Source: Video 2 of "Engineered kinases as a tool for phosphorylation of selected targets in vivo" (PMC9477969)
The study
The authors fuse kinase domains to small binders of fluorescent proteins, aiming to phosphorylate one chosen tagged protein in living Drosophila embryos. One kinase is Rok, whose target Sqh is the myosin II regulatory light chain.

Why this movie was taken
It films comparison conditions for the Rok kinase fused to the GFP nanobody vhhGFP4. Dorsal views of living embryos, from early dorsal closure stage. The engrailed-Gal4 driver expresses each construct in the posterior part of each epidermal segment, marked by mCherry-nls (magenta nuclei). Sqh::GFP (green) shows myosin II light chain. Top left: control, no construct. Top right: N-Rok-HA, active Rok kinase domain without nanobody. Bottom left: vhhGFP4 nanobody alone. Bottom right: SqhE20E21, a mimic of doubly phosphorylated Sqh, in embryos without Sqh::GFP (magenta only); this panel is blank in the last frame. One image per 10 min, clock 0 to 230 min; 40x objective; scale bar 50 µm.

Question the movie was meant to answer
Does dorsal closure, or the Sqh::GFP distribution where that marker is present, differ between these conditions and the control?

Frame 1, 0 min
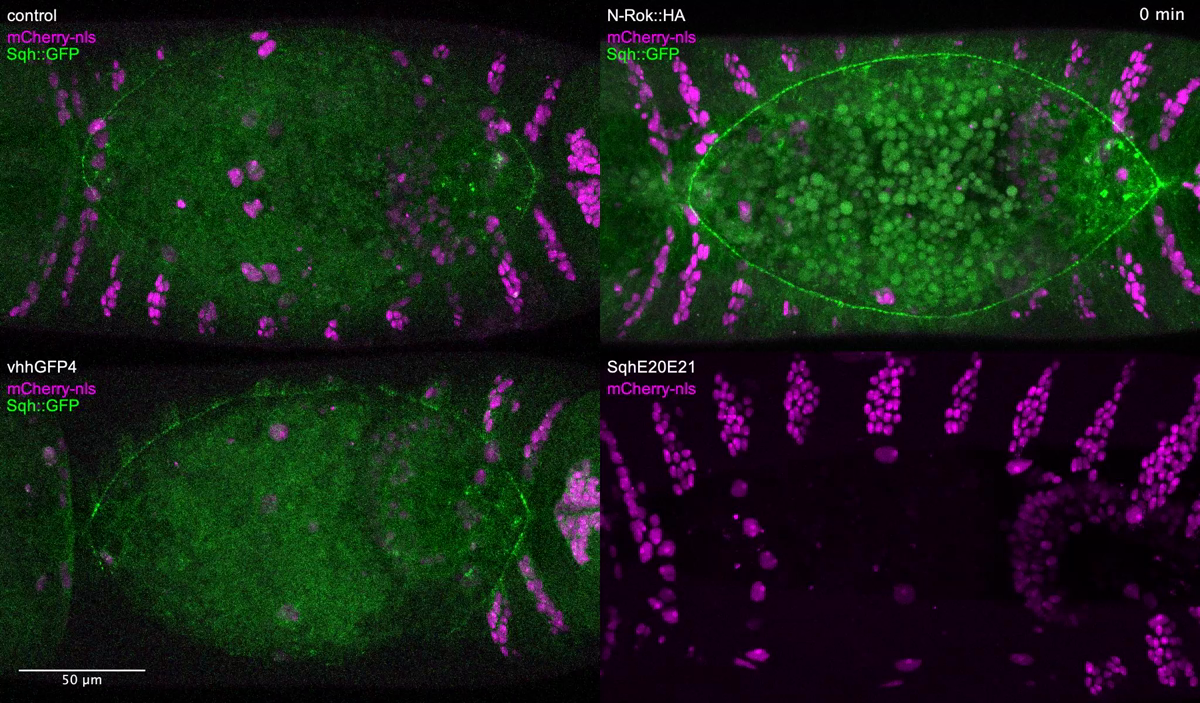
Dorsal closure is the system here. Two epidermal sheets move toward the dorsal midline to cover the amnioserosa, a thin tissue of large flat cells overlying the yolk. From other work, amnioserosa cells contract their apices, an actomyosin cable along the leading-edge epidermis pulls like a purse string, and the sheets zip together at the corners (canthi) [PMC6027880]. Both contractile parts use myosin II, which Rok activates by phosphorylating its light chain, Sqh. The engrailed stripes allow a test within each segment: does free Rok kinase domain, nanobody alone or phosphomimetic Sqh disturb myosin or closure in expressing cells beside non-expressing neighbours?

All four embryos are still open. Sqh::GFP outlines a nearly continuous cable with N-Rok. It is fainter and partial in the control, and patchy with vhhGFP4, whose few stripes in view already look brighter than the cells between them. Nanobody binding itself brightens the fluorophore, so this need not mean more myosin [PMC12135000]. The N-Rok embryo has sharper canthi, so it may be slightly older or in better focus; its brighter cable is not yet evidence of kinase activity. The round bodies beneath its amnioserosa are probably autofluorescent yolk granules. In SqhE20E21 only nuclei show: the stripes end at a wide dorsal gap containing scattered large nuclei, probably amnioserosa. Myosin cannot be judged there, only closure.

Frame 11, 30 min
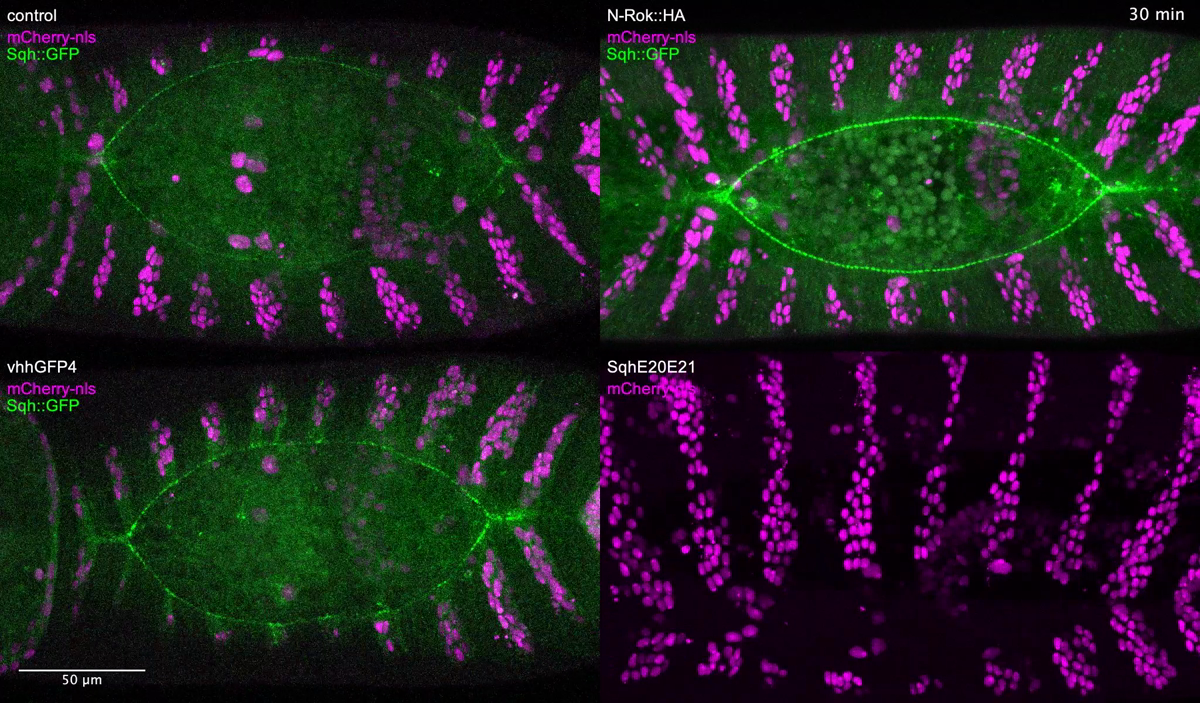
Dorsal closure is advancing in all three Sqh::GFP embryos as the epidermal sheets converge and begin zipping at the canthi. With N-Rok the opening narrows from roughly 105 to 60 µm and shortens; the control and vhhGFP4 openings also shrink, and vhhGFP4 forms a short myosin-rich seam behind its posterior canthus. Cable tension and amnioserosa contraction probably act together, but these frames cannot separate them.

The cable is now nearly continuous with vhhGFP4 and clearer in the control, supporting age or focus as part of N-Rok's early lead. In N-Rok it stays finely beaded and equally bright in stripes and interstripes, without a visible pucker, so free kinase does not obviously reorganise myosin. With vhhGFP4, Sqh::GFP is brighter in the stripes, by about a fifth across the sheet and a third along the cable. The nanobody probably brightens the GFP it binds rather than gathering extra myosin [PMC12135000], and the cable still runs smoothly through these cells.

In SqhE20E21, the two sets of stripes now lie closer together, but one side makes most of the shift and exposes more lateral cells, so the embryo has probably rolled and its closure rate is uncertain. Its stripes have also spread from about 27 to 35 µm apart, against 19-24 µm in the control and N-Rok; a roll would not do that.

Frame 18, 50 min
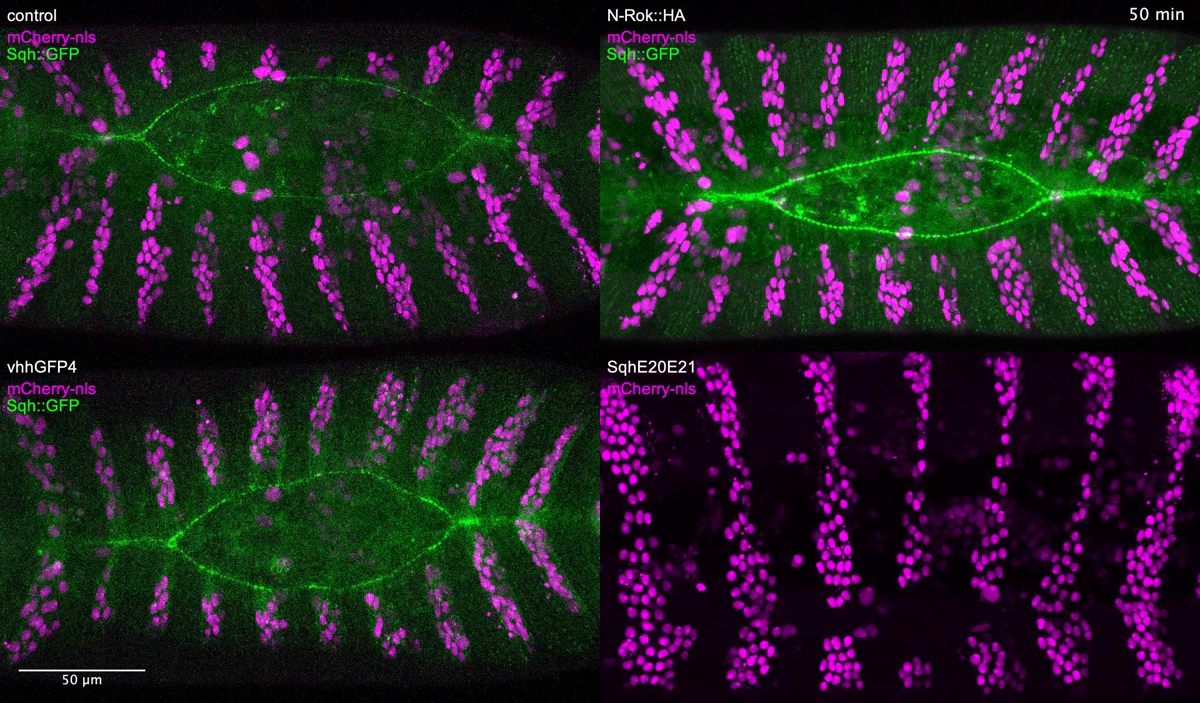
Dorsal closure continues in all four embryos, and zipping now contributes clearly. With N-Rok the opening narrows from about 60 to 33 µm while both canthi advance inward, lengthening the myosin-rich seams behind them. The control and vhhGFP4 openings narrow to about 47 µm, and all three lose roughly 25-34 µm of width in 20 min, the control most, although it has probably rolled, so its width is approximate. N-Rok therefore keeps its head start rather than pulling ahead, which favours a difference in stage over faster closure caused by the kinase.

The N-Rok cable still passes evenly through stripes and interstripes. Bright Sqh::GFP foci now lie inside its opening, mostly near the anterior canthus; these may be contracting or extruding amnioserosa cells, and weaker foci in the control make them unspecific to kinase. With vhhGFP4, every stripe now stands out by its Sqh::GFP, and the cable is still about a quarter brighter inside stripes than between them. Its outline stays smooth and zipping proceeds, so nanobody-bound myosin light chain seems able to work.

In SqhE20E21, both margins now approach each other and some stripes almost meet, so closure is real despite the suspected roll.

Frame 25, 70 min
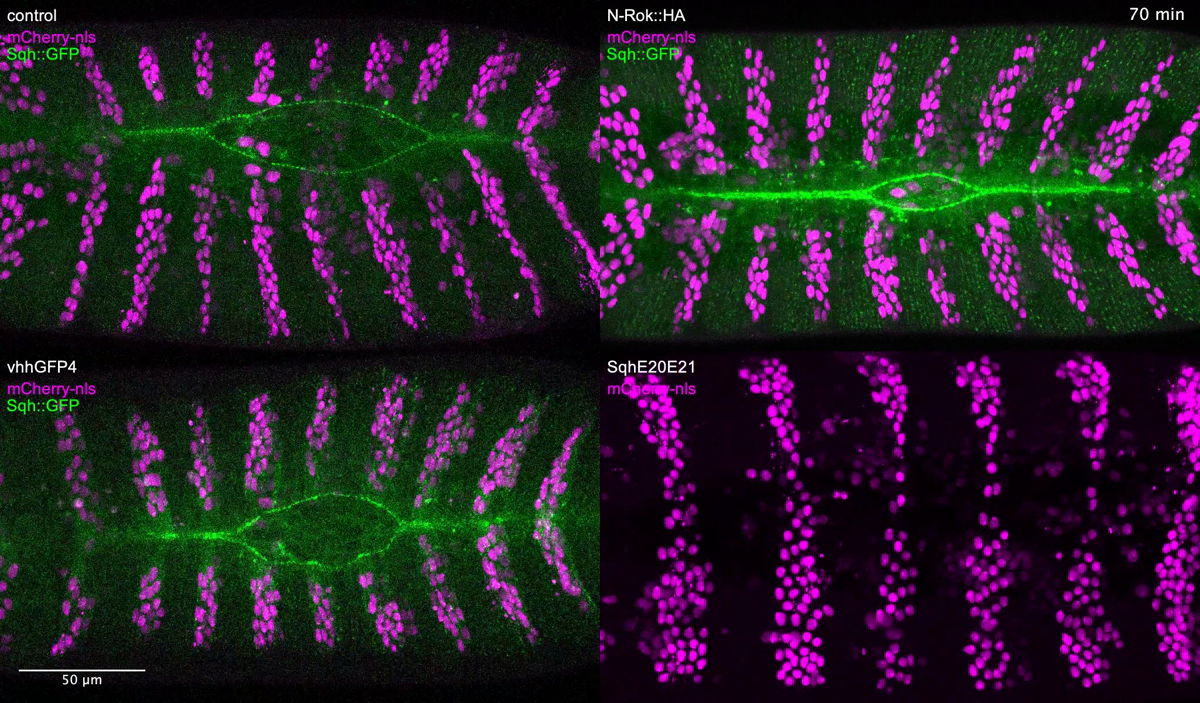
Zipping now dominates closure. In N-Rok the opening shortens from about 115 to 43 µm and narrows from 33 to 14 µm as both canthi advance along bright Sqh::GFP seams, so cable myosin persists, at least briefly, where the sheets have met. The control loses about 42 µm of length and vhhGFP4 about 48 µm, and both narrow to about 29 µm.

N-Rok thus zips faster over this interval, but its opening started narrower. Where the margins meet at a shallow angle, a small inward movement carries the canthus a long way. The fair test is whether the control and vhhGFP4 speed up now that they are this narrow. The N-Rok margin still shows no break at stripe boundaries, and facing stripes meet roughly in register, so cell matching looks intact.

In SqhE20E21 the remaining gap has almost gone, with several stripes nearly continuous across it, though nuclei alone cannot show whether the epithelium has sealed. Its stripes now lie about 44 µm apart, against 25 µm in the other embryos. Its nuclei are no larger, so magnification does not explain this. Its epidermis is therefore longer along the body axis at a similar degree of closure; stage, body region or the phosphomimetic could be responsible.

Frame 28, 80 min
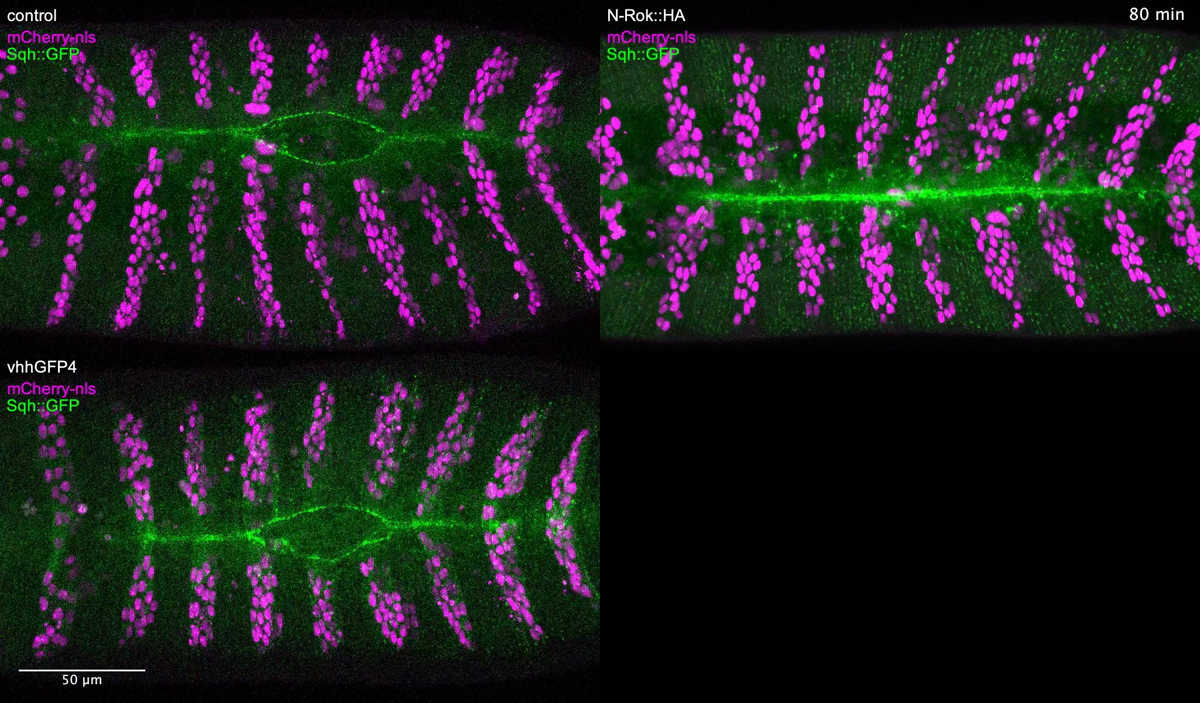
The N-Rok embryo finishes visible closure: its remaining opening, about 43 µm long, disappears and Sqh::GFP now marks one unbroken midline seam. The seam is widest, about 4 µm, where the sheets have just met, probably because two cables lie side by side there; most of the earlier-zipped part stays narrower and bright, so there is no general relaxation yet. Facing stripes remain in register without an obvious pucker, so free kinase domain does not prevent cell matching or closure. A few mCherry nuclei lie where the gap was, probably amnioserosa being covered or late-meeting epidermal cells.

The control partly passes the speed test. It narrows from about 29 to 20 µm and loses 38 µm of length in 10 min, nearly twice its earlier rate and close to N-Rok's previous pace. This supports stage and geometry over kinase-driven acceleration. In vhhGFP4 the opening narrows similarly, to about 22 µm, but shortens only about 10 µm, so zipping slows while the sheets still converge; one interval cannot establish a nanobody effect.

SqhE20E21 has no image here, so its final sealing remains unproven.

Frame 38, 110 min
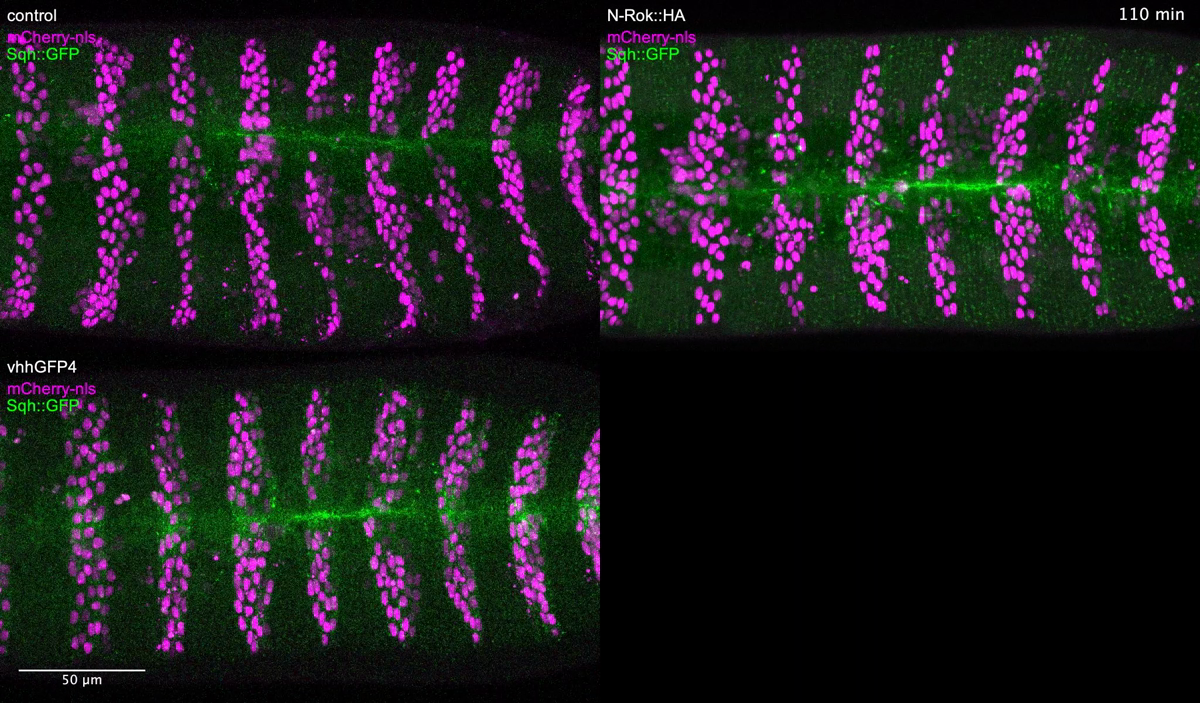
Closure is now finished in all three Sqh::GFP embryos, and the system switches to dismantling its contractile machinery. The control closes between 90 and 100 min, and vhhGFP4, with only a small remnant at 100 min, closes by 110 min. Control and vhhGFP4 pass through the roughly 14 µm width N-Rok had at 70 min, then close within about 10-20 min. N-Rok's lead therefore looks mainly like a difference in stage. The slow zipping of vhhGFP4 did not last: it shortens about 25 µm from 80 to 90 min, so nanobody alone shows no lasting defect.

Along the seam, Sqh::GFP fades in the earlier-zipped ends and stays brightest centrally, where the sheets met last, in all three embryos, though the control seam is dimmer overall. Cable myosin probably disassembles once facing cells have joined, and free kinase does not keep it assembled. With vhhGFP4, Sqh::GFP stays roughly a third brighter in the stripes while the seam fades, so bound nanobody does not hold the seam together either.

Anterior stripes spread apart by about a quarter in all three embryos, perhaps through midline relaxation or the pull of head involution.

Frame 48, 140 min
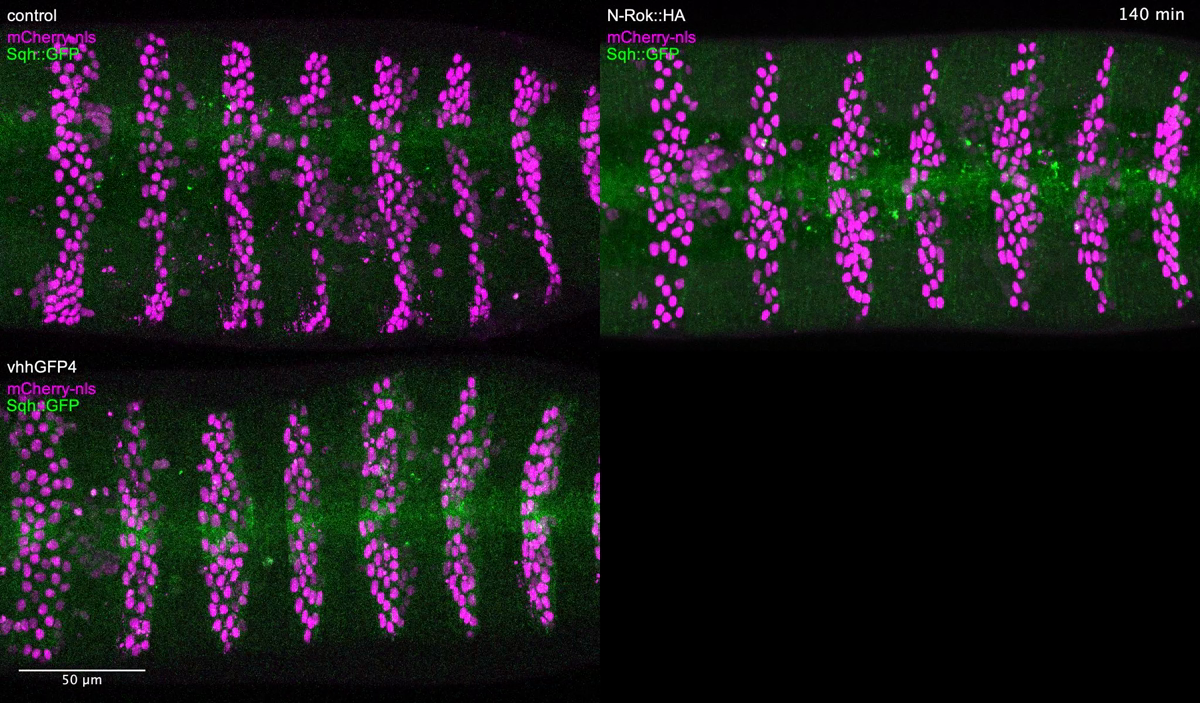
The epidermis of all three Sqh::GFP embryos is now dismantling the closure cable. The seam shortens to a central line by 120 min, leaves fragments at 130 min and is gone as one sharp line at 140 min, within a broad, diffuse midline band. Myosin II probably leaves the contacts as tension falls, while the band may include deeper dorsal tissue. The trace outlasts closure by about 50 min in N-Rok, 30 min in the control and 20 min in vhhGFP4, yet all three end at nearly the same clock time. Time since contact alone may therefore not set disassembly, and free kinase does not hold the cable permanently.

A new Sqh::GFP line appears along the posterior edge of the stripes in N-Rok and, more weakly, the control. This is the segment border, so myosin may be gathering there as grooves or muscle attachments form; its presence in the control makes it independent of kinase.

N-Rok's remaining foci lie around the midline within and between stripes, with weaker ones in the control, so they may be cell remnants or scavenging haemocytes.

Stripe spacing grows by roughly 10-15% in all three embryos, extending the earlier stretch to more posterior segments, and the joined epidermis deforms as one sheet without reopening.

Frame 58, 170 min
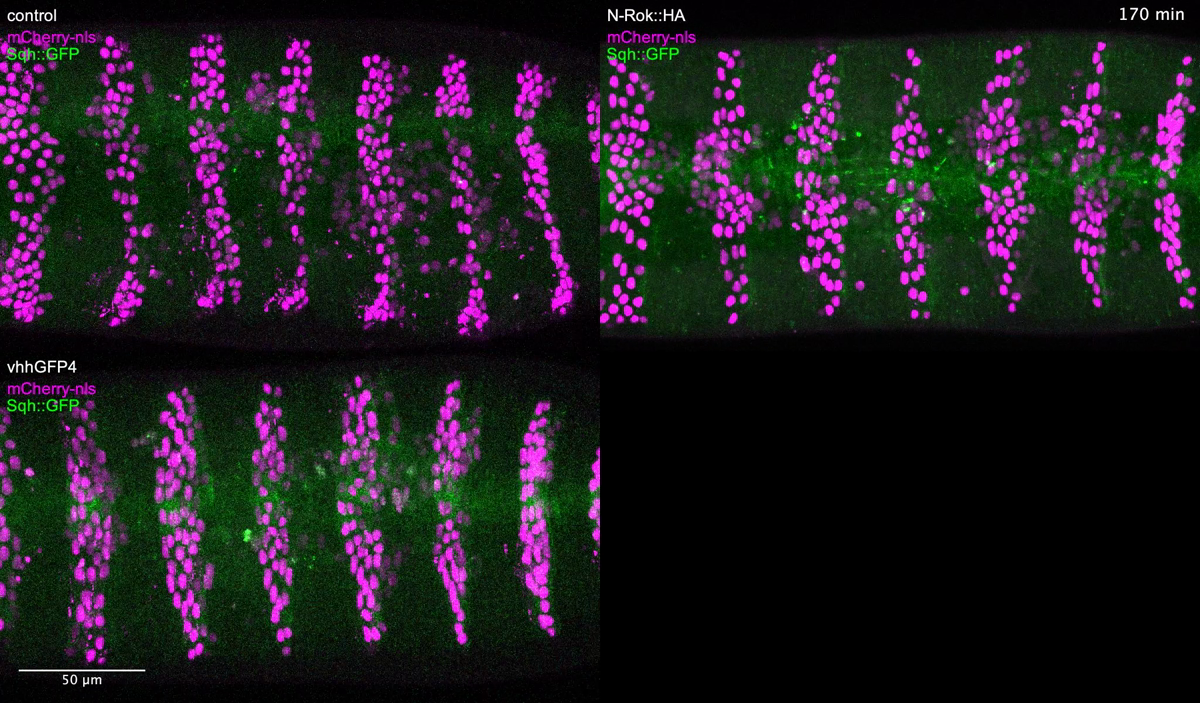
The dorsal epidermis of all three Sqh::GFP embryos now slides forward over deeper tissue. The most anterior tracked stripes advance roughly 15-20 µm at a fairly steady pace, while the most posterior ones barely move or, in the control, shift about 5 µm backward, so the sheet lengthens by about 9-12%. In N-Rok, the out-of-focus mCherry nuclei behind the first stripe stay put as the second stripe reaches them; vhhGFP4 looks similar. This weakens midline relaxation and favours an anterior pull, probably from head involution. The stripes do not clearly widen, so non-expressing cells probably provide most of the added length.

Midline Sqh::GFP fades further in the control. N-Rok instead shows short streaks, by 160-170 min several running side by side along the body axis. A single seam would not leave parallel lines, so the forming dorsal vessel or muscle coming into focus is likelier, and they do not establish a kinase effect. In vhhGFP4, stripe cells remain clearly brighter for Sqh::GFP, most of all where they cross the midline. A focus near the midline brightens, and nearby deep cells carry both markers, perhaps haemocytes that engulfed debris. Such foci again do not require Rok.

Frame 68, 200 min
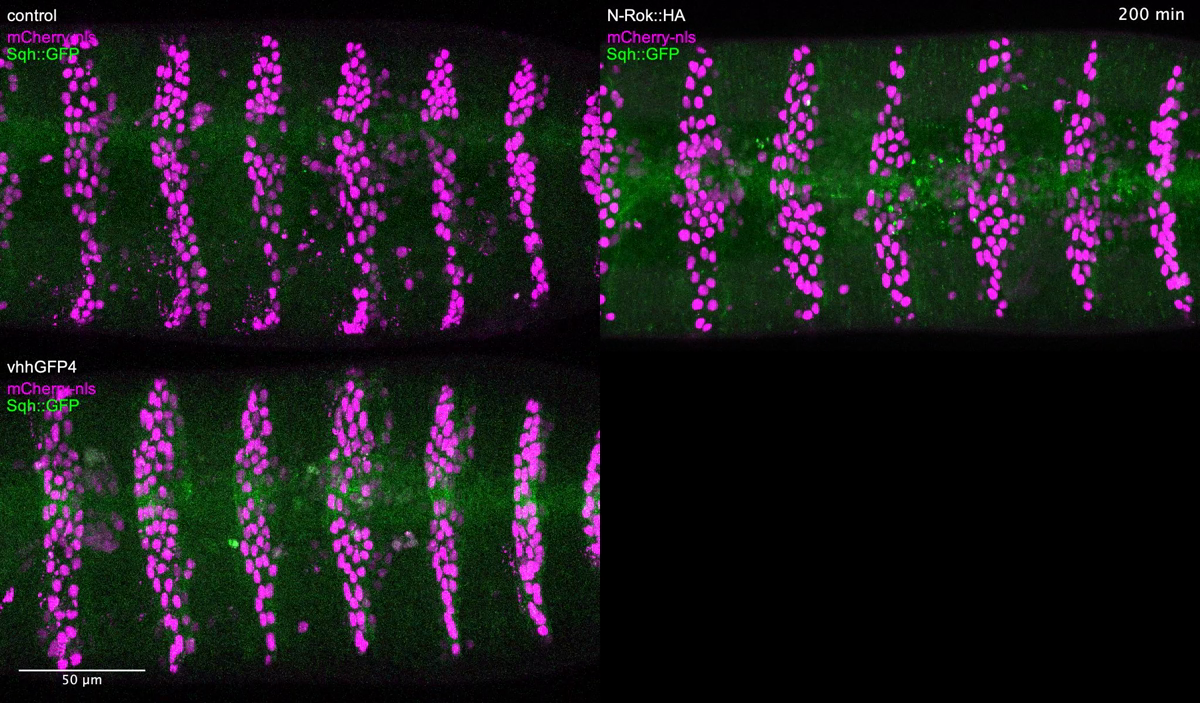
The joined epidermis of all three Sqh::GFP embryos keeps sliding forward, and the anterior pull now seems to reach further back. Anterior stripes advance about 11-16 µm. In the control even the most posterior tracked stripes move about 9 µm, against 1-3 µm with N-Rok and vhhGFP4. The sheet still lengthens by only about 4-6% in each, so kinase and nanobody leave this deformation largely unchanged; the control's extra movement may include whole-embryo drift.

N-Rok's midline streaks of Sqh::GFP fade to a few short segments by 200 min within the diffuse band, while a cluster of bright foci persists near one stripe. Streaks and foci lie at the midline and not along the stripes, so they do not map onto kinase expression. The Sqh::GFP lines at the posterior stripe edges remain visible in N-Rok, so segment borders keep their myosin longer than the closure seam did.

Deep cells do not all follow the epidermis. Blurred Sqh::GFP bodies appear near the N-Rok midline by 180-190 min, and larger mCherry bodies emerge behind the first vhhGFP4 stripe. These are probably gut or haemocytes shifting into focus, not cells altered by kinase.

